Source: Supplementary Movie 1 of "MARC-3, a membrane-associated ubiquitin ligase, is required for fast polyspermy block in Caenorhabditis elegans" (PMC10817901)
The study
The authors examine MARC-3, a worm relative of the mammalian MARCH ubiquitin ligases, and test what it does in oocytes and newly fertilized eggs, including in the handling of maternal membrane proteins and in sperm entry.

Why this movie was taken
It is part of the basic description of where MARC-3 is in the cell. It shows maturing oocytes and early embryos inside a living adult hermaphrodite. MARC-3::GFP (green) is a fusion protein expressed from the germline pie-1 promoter; mCherry::RAB-5 (magenta) marks early endosomes. Three panels, left to right: MARC-3::GFP, mCherry::RAB-5, merge (overlap looks white). The legend says images were taken every 1.5 s and played at 30 frames per second. The clock at top left of each panel runs from 0.0 to 1167.0, apparently in seconds (about 19 min). Each panel has a scale bar; its length is not given for this movie.

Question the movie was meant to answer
Where is MARC-3 in oocytes and early embryos, does its distribution change over time, and how does it compare with that of RAB-5?

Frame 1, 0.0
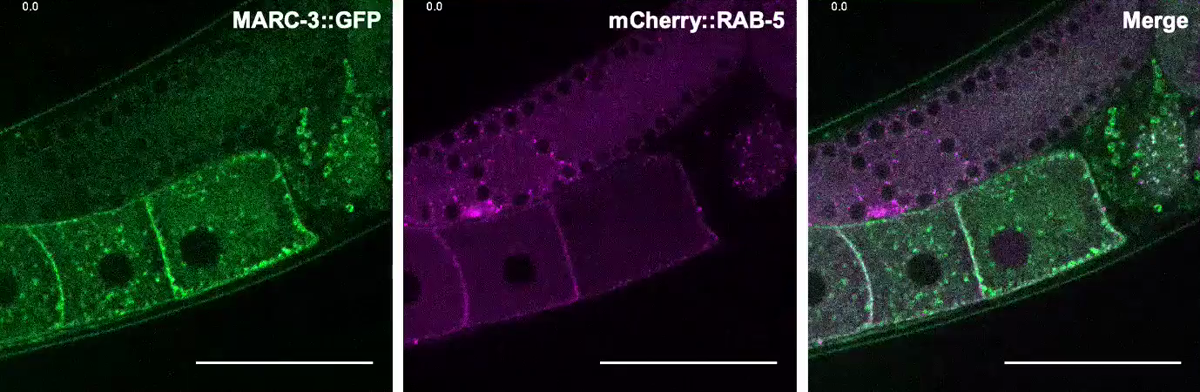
The proximal gonad is an assembly line for oocytes. Germ nuclei sharing a common cytoplasm in the distal arm supply cells that grow in single file toward the spermatheca. In C. elegans, a sperm-derived signal triggers maturation of the oldest oocyte (-1): its nuclear envelope breaks down, it is ovulated into the spermatheca, and it is fertilized. Its surface is then remodelled as endocytosis removes maternal membrane proteins, a step in which a MARCH-type ubiquitin ligase could plausibly act. The movie asks whether MARC-3 changes location during this transition and whether it enters RAB-5 early endosomes.

For now the oocytes are still queued. MARC-3::GFP lines their plasma membranes and also marks many internal spots and cortical clusters, while the distal germline carries little. RAB-5 traces the oocyte borders too, but most internal MARC-3 spots lack it, so they are probably another compartment, perhaps Golgi or secretory. Beyond the -1 oocyte, a body with spots positive for both markers is probably part of an earlier embryo.

The -1 oocyte may already be maturing: its nucleus excludes MARC-3 but no longer stands out as a RAB-5-free hole, as its neighbour's does, suggesting a leaky envelope.

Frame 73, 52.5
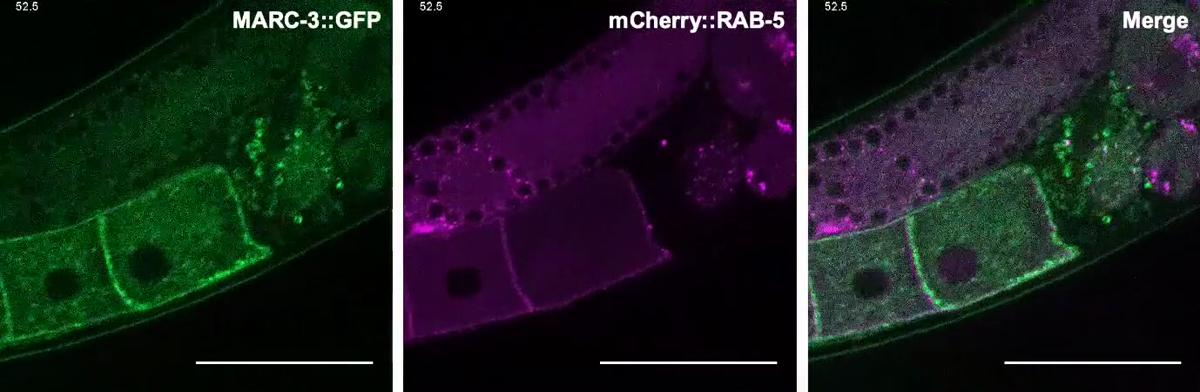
The -1 oocyte seems to be progressing toward ovulation without leaving the queue: it stays box-shaped and pressed against its neighbour. Its interior MARC-3 spots thin out over the first 40 s or so, leaving a smoother cytoplasm, while MARC-3 persists along the plasma membrane. The -2 oocyte loses spot contrast too, by about 30% against about 40% in deep -1 cytoplasm over the first 36 s, although it keeps more spots. Cargo leaving these compartments during maturation is therefore only one possibility; bleaching or focus could dim them in both cells, and the animal's shift near 52.5 smooths both further.

The -1 nucleus still excludes MARC-3, while RAB-5 inside it equals the surrounding cytoplasm. The -2 nucleus excludes both. This fits an envelope that has already become fenestrated: in other C. elegans oocytes, soluble proteins then cross, while ER sheets keep enclosing the region and hold organelles out through metaphase I (PMC11222656, PMC12495482).

RAB-5 still traces the oocyte borders, with no new internal endosomes that share MARC-3. The bright RAB-5 clusters beyond the oocytes came into view with the shift.

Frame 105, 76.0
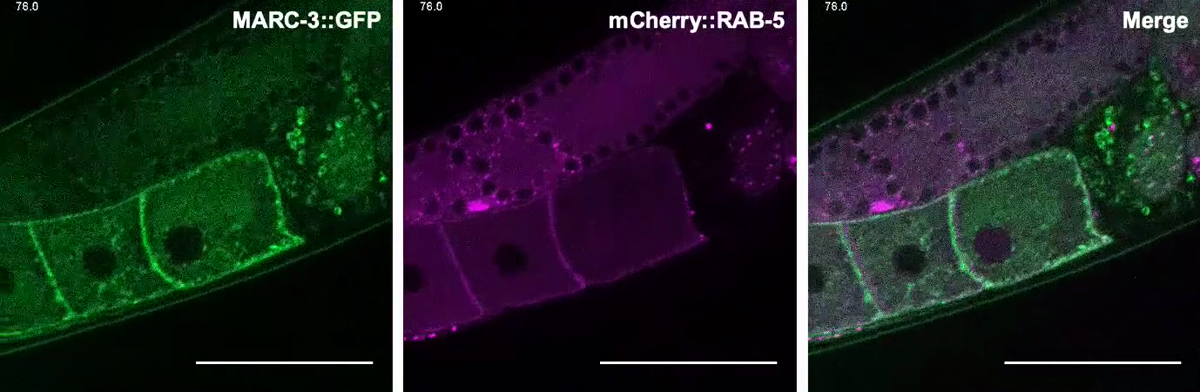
The -1 oocyte is still maturing in place and has not begun ovulation. It stays box-shaped, and its pointed front corner still reaches toward the spermatheca. The row, the distal arm and the neighbouring tissue drift together, so this is movement of the animal, not transport of the oocyte.

The two oldest oocytes differ, but less sharply than their first appearance suggested. MARC-3 spots become visible again in -2 after the smoothing at 52.5, so part of that was focus or motion, yet they do not regain their starting contrast. Most of the -1 interior is smooth, with small specks left near its nucleus and cortex. A stage difference is real, but because both cells have dimmed, bleaching remains a fair explanation for part of the loss. The frames do not show whether any cargo reached the plasma membrane, where MARC-3 persists.

The -1 nuclear region still excludes MARC-3 but not RAB-5, as expected if ER membranes still enclose it. The MARC-3-channel rings beyond the oocyte largely lack RAB-5 and may be autofluorescent gut granules.

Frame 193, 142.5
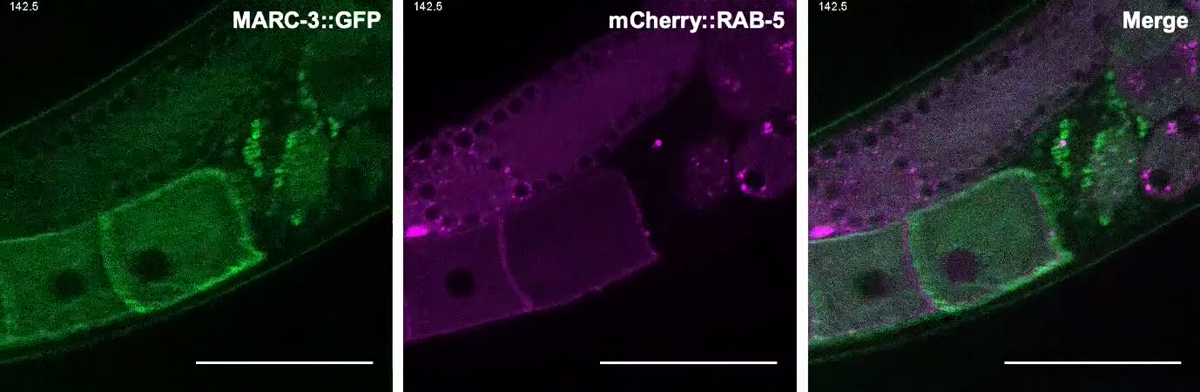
The -1 oocyte is holding in a late stage of maturation, with no sign of ovulation. For almost a minute the two oldest oocytes keep their difference: -2 retains plentiful MARC-3 spots, while -1 stays largely smooth inside, with MARC-3 along its plasma membrane. A contrast this stable in the same focal plane suggests a maturation-linked state. The -1 nuclear region remains round, excluding MARC-3 but not RAB-5, so a membrane barrier probably persists although soluble proteins can cross it.

The animal then moves abruptly just before 142.5. The smeared spots in -2 and the separated MARC-3 and RAB-5 borders reflect motion, not dispersal or sorting.

The shift brings rounded cells, probably of an older embryo, further into view. RAB-5 forms bright clusters there, some around a nucleus, while MARC-3 is weak and shows no oocyte-like surface rim. That fits loss of maternal MARC-3 after fertilization, though the loss itself has not been seen and focal depth may contribute.

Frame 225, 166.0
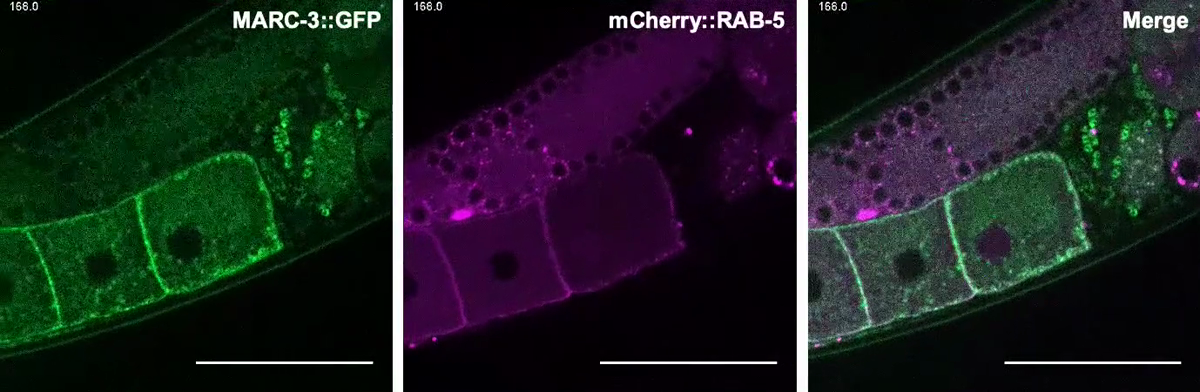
The -1 oocyte is still held in late maturation, but the mechanical load on it has changed. Its rear border, which bulged into -2, flattens over the last several seconds, and the cell shortens slightly as its rear moves toward the spermatheca farther than its front. The distal arm above shifts with the rear of the row, so body or gonad movement probably compresses the oocyte lengthwise; sheath contraction could contribute, but this is not yet ovulation, since the front has not entered the spermatheca.

With the animal steadier, MARC-3 and RAB-5 again overlap along the oocyte borders, confirming that their separation at 142.5 was motion. MARC-3 spots are distinct in -2 and in the -3 oocyte edging into view. In -1 they remain few, mostly specks near the nucleus and cortex, without RAB-5 partners. The oldest oocyte therefore holds a smaller internal MARC-3 pool than its neighbour, but since spots dimmed in both during the first minute, the movie does not show that maturation caused the drop. There is no sign yet of uptake from the surface. The -1 nuclear region stays round and still excludes MARC-3 but not RAB-5.

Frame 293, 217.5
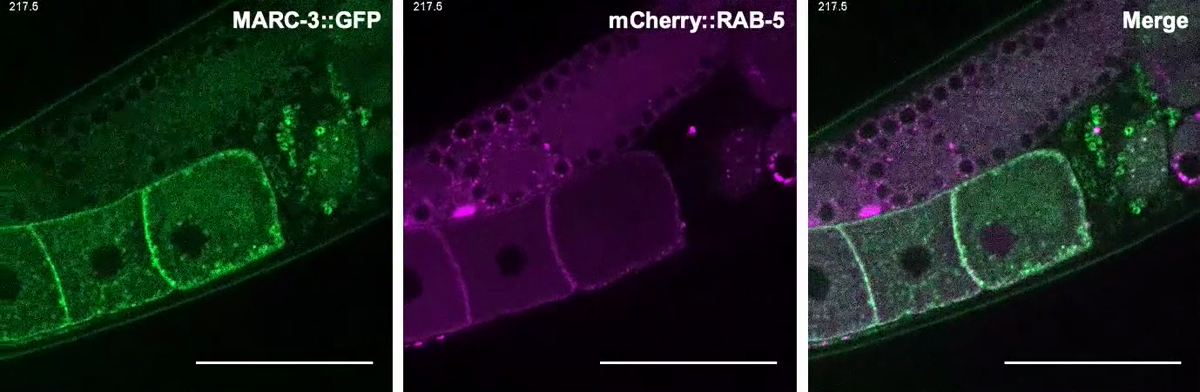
The -1 oocyte stays in late maturation and has not entered the spermatheca. The row rocks back and forth: the -1/-2 border bows toward -2, straightens, then bows again by 217.5, while the -2/-3 border goes from nearly straight to bulging toward -2. The flattening at 166.0 was therefore reversible, not the start of sustained compression. Body movement could push on these soft cells, and sheath contractions may add to it, since in C. elegans they intensify before ovulation, but the frames cannot separate the two.

The -1 nuclear region still excludes MARC-3 but not RAB-5. Its outline looks less even from about 201 s, perhaps because the remaining membrane barrier is losing its shape, although deformation or focus could do the same.

MARC-3 keeps its stage difference, with scattered spots in -2 and few in -1 beyond the cortex. It still overlaps RAB-5 along the oocyte borders, and no wave of shared internal endosomes appears, so bulk uptake of MARC-3 from the surface has not visibly begun.

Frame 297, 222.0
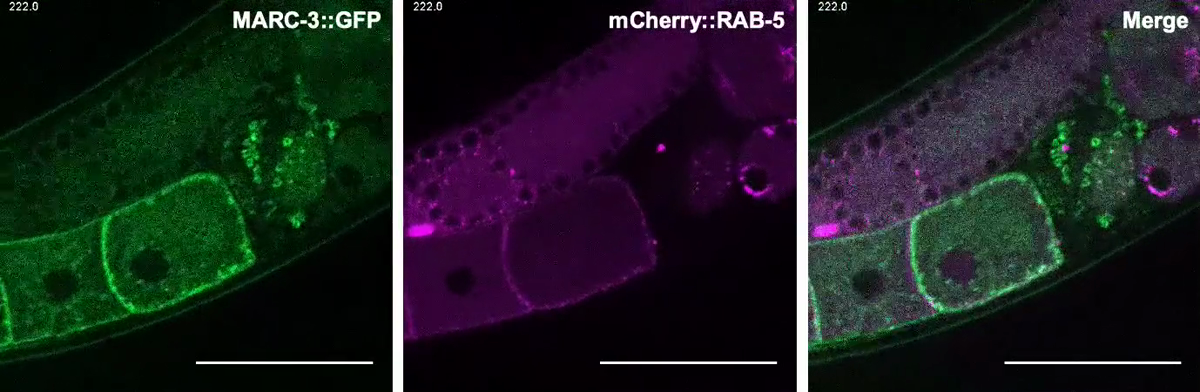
The -1 oocyte is still in late maturation and has not started ovulation. Within a few seconds the oocyte row, distal arm and neighbouring tissue all shift away from the spermatheca side, so the animal is moving. The rear of the row travels somewhat farther than its front, and -1 and -2 lengthen slightly, opposite to the shortening at 166.0. The -1/-2 border briefly straightens, then bows strongly toward -2 again. This elastic back-and-forth fits soft cells loaded by body movement, with a possible sheath contribution.

The -1 nuclear region looks angular mid-shift but is clearly round again by 222.0, still excluding MARC-3 but not RAB-5. Its uneven outline since about 201 s was therefore more likely deformation or focus than a failing membrane barrier.

MARC-3 remains along the -1 plasma membrane, with no new internal endosomes shared with RAB-5. The offset between their borders, and the fainter spots in -2, come with the movement and do not show sorting or dispersal.

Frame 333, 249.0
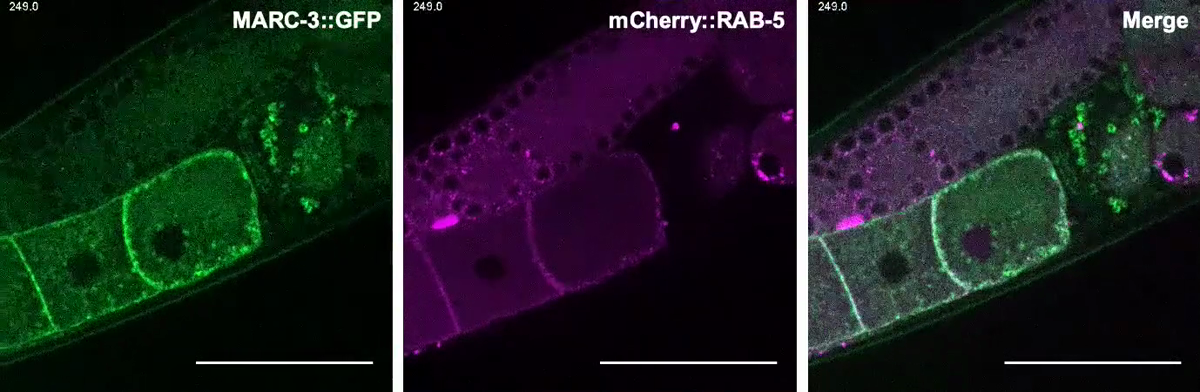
The -1 oocyte may be starting to round up, the cortical rearrangement that precedes ovulation in C. elegans, although it has not entered the spermatheca. The row first slides toward the spermatheca and the -1/-2 border straightens by about 231 s; the border then bows toward -2 again over the following seconds. By 249.0, -1 is somewhat shorter than at 222.0 and its pointed front corner is blunter. Earlier shape changes reversed with body movement, so only persistent rounding would point to remodelling by the oocyte's own cortex.

The -1 nuclear region still excludes MARC-3 but not RAB-5. Its edge looks ragged at 244.5 and the region slightly narrower at 249.0, with small MARC-3 specks close around it. Membranes may be starting to encroach on the nuclear space, but a tilt or focus change could look the same.

MARC-3 stays on the -1 plasma membrane, patchy near the front corner, and overlaps RAB-5 along the borders. No shared internal endosomes appear, so bulk uptake still has not visibly begun.

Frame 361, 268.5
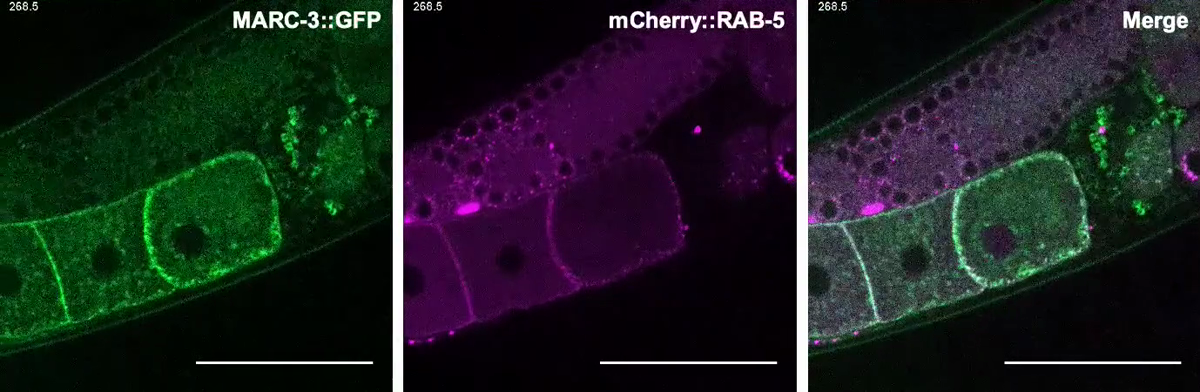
The -1 oocyte is still waiting in late maturation, but its nuclear region is now persistently irregular. Its outline stays angular and ragged throughout this interval, while the -2 nucleus stays smooth and round in the same frames. General noise or blur therefore explains it less well. The remaining membrane barrier is probably losing its shape, though local tilt is still possible. It has not collapsed, because MARC-3 remains largely excluded while RAB-5 is not. The -3 nucleus, now entering view, excludes both proteins like that of -2, so RAB-5 entry remains specific to the oldest oocyte.

The blunter front corner and shorter length of -1 seen at 249.0 are maintained but do not advance. The row slides slowly along with the neighbouring gut granules, so this is animal movement, not ovulation, and active cortical rounding remains unproven.

MARC-3 stays on the oocyte surface, with dense patches near the front corner. The RAB-5 spot there appears to lie just outside the MARC-3 border, so it is not evidence of uptake.

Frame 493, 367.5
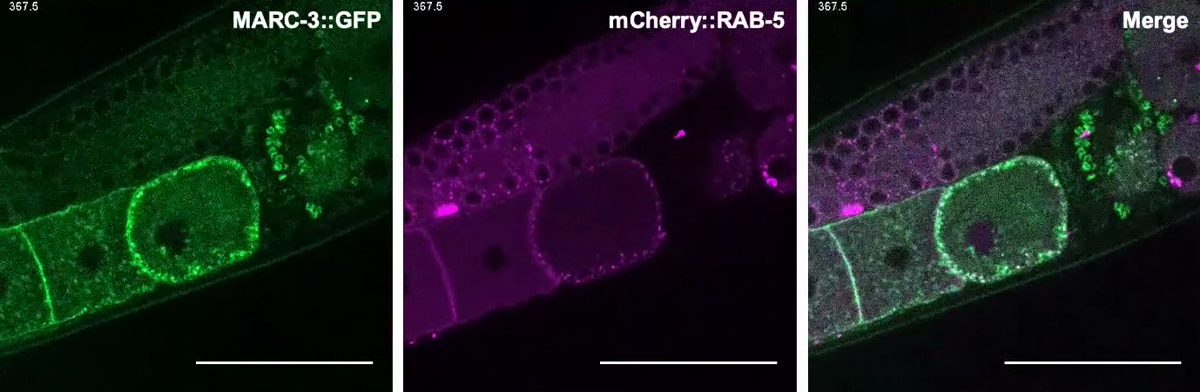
The -1 oocyte is now remodelling its own cortex, although it has not entered the spermatheca. It rounds up gradually: its rear border curves more, its corners soften, and its cross-section shrinks by about 9% while its length changes little. This persists while the -2/-3 border stays nearly straight, so active cortical rearrangement, left unproven earlier, is now the better explanation than body movement.

The nuclear region still excludes most MARC-3, but from about 334 s MARC-3-bearing specks press against its edge, and by 367.5 the edge is deeply notched. MARC-3 does not rise appreciably inside it, so the membranes around the region are changing shape rather than visibly filling it; the -2 nucleus stays round and excludes both proteins.

MARC-3 and RAB-5 both change from fairly even lines into beads around the -1 cortex, beginning at about 300 s, with more and more beads shared, whereas the -2/-3 border stays smooth. This could be early endosomes gathering beneath the membrane, or membrane folding and clustering. The deeper cytoplasm has almost no shared endosomes, so bulk uptake remains unshown.

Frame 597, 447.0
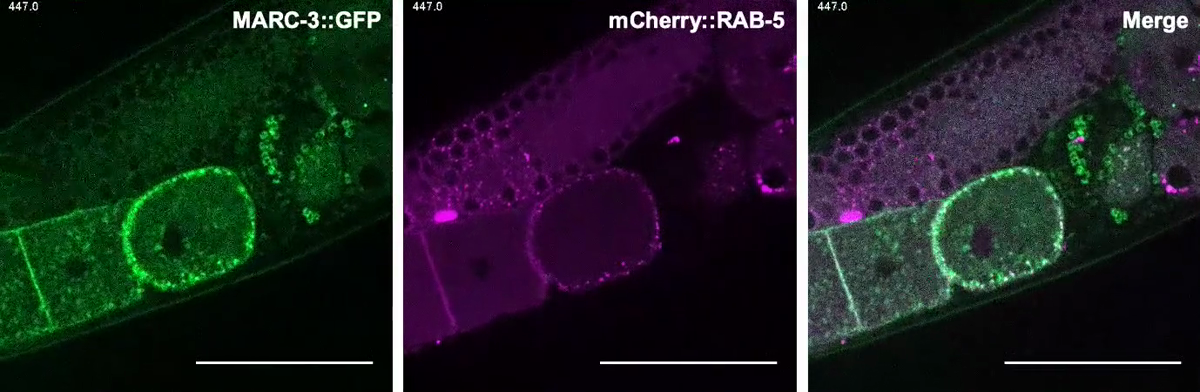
The -1 oocyte continues rounding but has not been ovulated. Its front corners soften further, its outline becomes nearly oval, and by 447.0 a small cleft opens where it meets -2 at the gonad wall. Cell length barely changes, so the cortex is probably still reshaping the cell, with rising tension as a plausible cause. The -2/-3 border straightens and tilts, a reminder that body or sheath forces still act.

The -1 nuclear region passes through ragged, angular shapes and ends as a smaller, smoother oval, with MARC-3 specks around it. The notch at 367.5 did not deepen into a lasting fold. Membranes may be closing in on the nuclear space, but the -2 nucleus also looks smaller and blurrier by 447.0, so a focus shift probably contributes. MARC-3 remains excluded.

The beaded MARC-3 cortex persists for the whole interval, with beads shared with RAB-5 mainly along the outer gonad-wall side. This suggests a stable cortical compartment, perhaps early endosomes, but no beads visibly move inward, so bulk uptake is still not seen.

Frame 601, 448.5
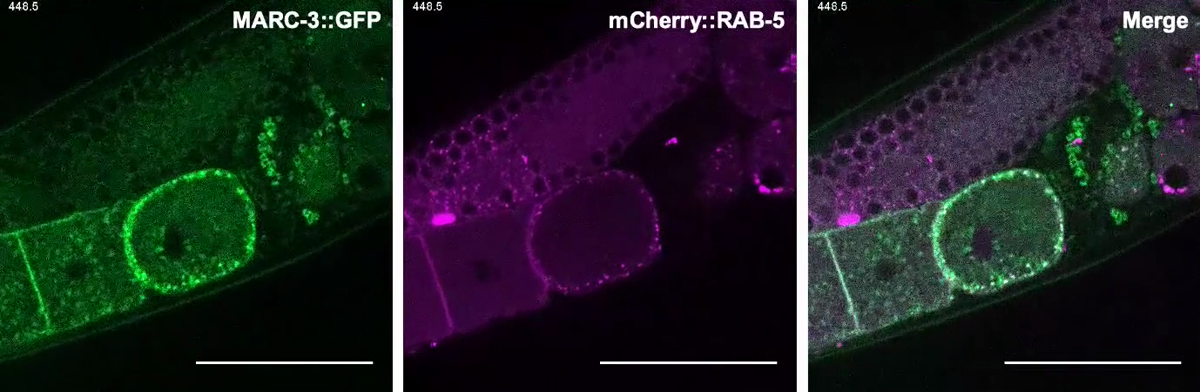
The -1 oocyte has not visibly changed in these 1.5 s: it stays rounded and unovulated, with the small cleft beside -2 still open. The distal arm and oocyte row shift together very slightly, as expected from body movement.

The short step does show that individual cortical MARC-3 beads, including those shared with RAB-5 along the outer gonad-wall side, keep their positions relative to one another. They are therefore not moving rapidly over this interval and may be held at the cortex, although slower inward transport would be missed.

The -1 nuclear region remains a small oval flanked by the same MARC-3 specks. It still excludes MARC-3 but not RAB-5, so neither membrane invasion nor final collapse of the barrier has visibly advanced.

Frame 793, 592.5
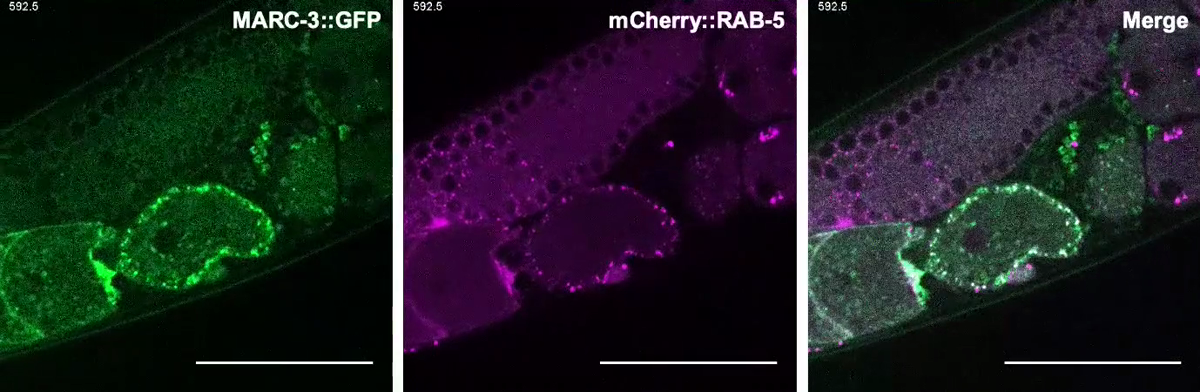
The -1 oocyte has separated from -2 and now appears to be starting ovulation. The two membranes begin to part by about 496 s, a clear gap opens by 520 s, and the cell stays fairly rounded, with a tapering rear, until about 568 s. By 592.5 its front has pushed forward and narrowed while its rear has barely moved, so the cell stretches, probably squeezed by the sheath and drawn over by the opening spermatheca. A small body with bright RAB-5 spots and diffuse MARC-3 sits in a new indentation beside the leading end; it may be a germline fragment pressing on the cell, although a constricting spermathecal neck could also dent it.

As -1 separates, its MARC-3 rim breaks into discrete cortical spots, many shared with RAB-5. This strengthens the case for early endosomes at the cortex, before any visible fertilization, but inward uptake is still not seen. Both markers brighten on -2's front membrane, probably because it is folded.

The -1 nuclear region becomes less sharply set off: MARC-3 inside it rises from about a third to about half of the surrounding level by 520 s. Membranes may be starting to enter, although a smaller zone or a focus change could also blur the contrast.

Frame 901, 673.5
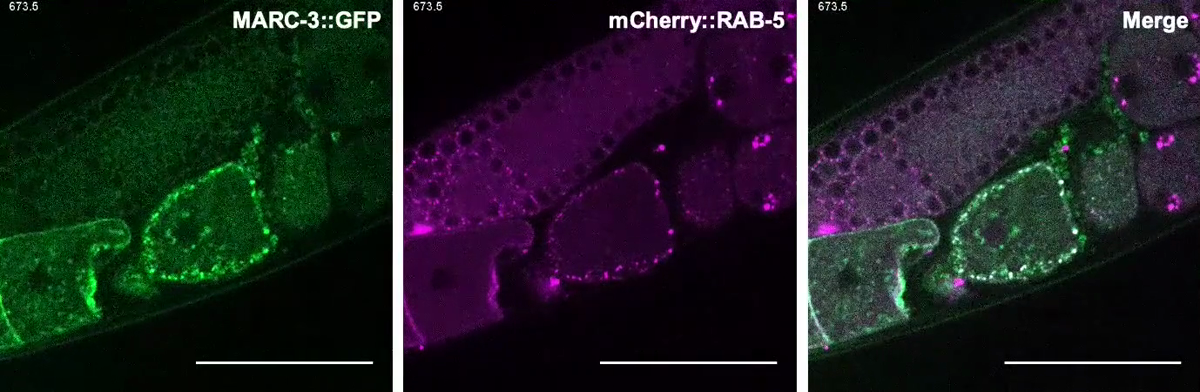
The -1 oocyte now appears to enter the spermatheca, although the spermathecal wall is unlabelled. Its front broadens and flattens while its rear tapers and leaves -2 farther behind. The small RAB-5-rich body slides backward along the oocyte from the front indentation to the rear, even as the oocyte advances. This suggests that surrounding tissue is being drawn back over the cell like a sleeve, as sheath contraction pulls the spermatheca over an ovulating oocyte in C. elegans. From about 650 s a blurred MARC-3-positive mass forms where this body meets the tapered tip, and it is parting from the oocyte by 673.5. It could be the body itself, or cytoplasm pinched from the rear by the closing neck. Meanwhile -2 pushes a smooth lobe into the vacated space, while its facing membrane stays crumpled and MARC-3-rich.

MARC-3 at the -1 cortex remains in discrete spots, many shared with RAB-5. From about 620 s they form a band several spots deep, especially at the rear. This may hint at inward uptake, but a tilted view of the tapering surface could look similar. Fertilization is not visible. MARC-3 clumps without RAB-5 become clearer near the nuclear region. That region is easier to see again, but MARC-3 inside it stays near half the surrounding level, so the weaker exclusion since about 520 s persists.

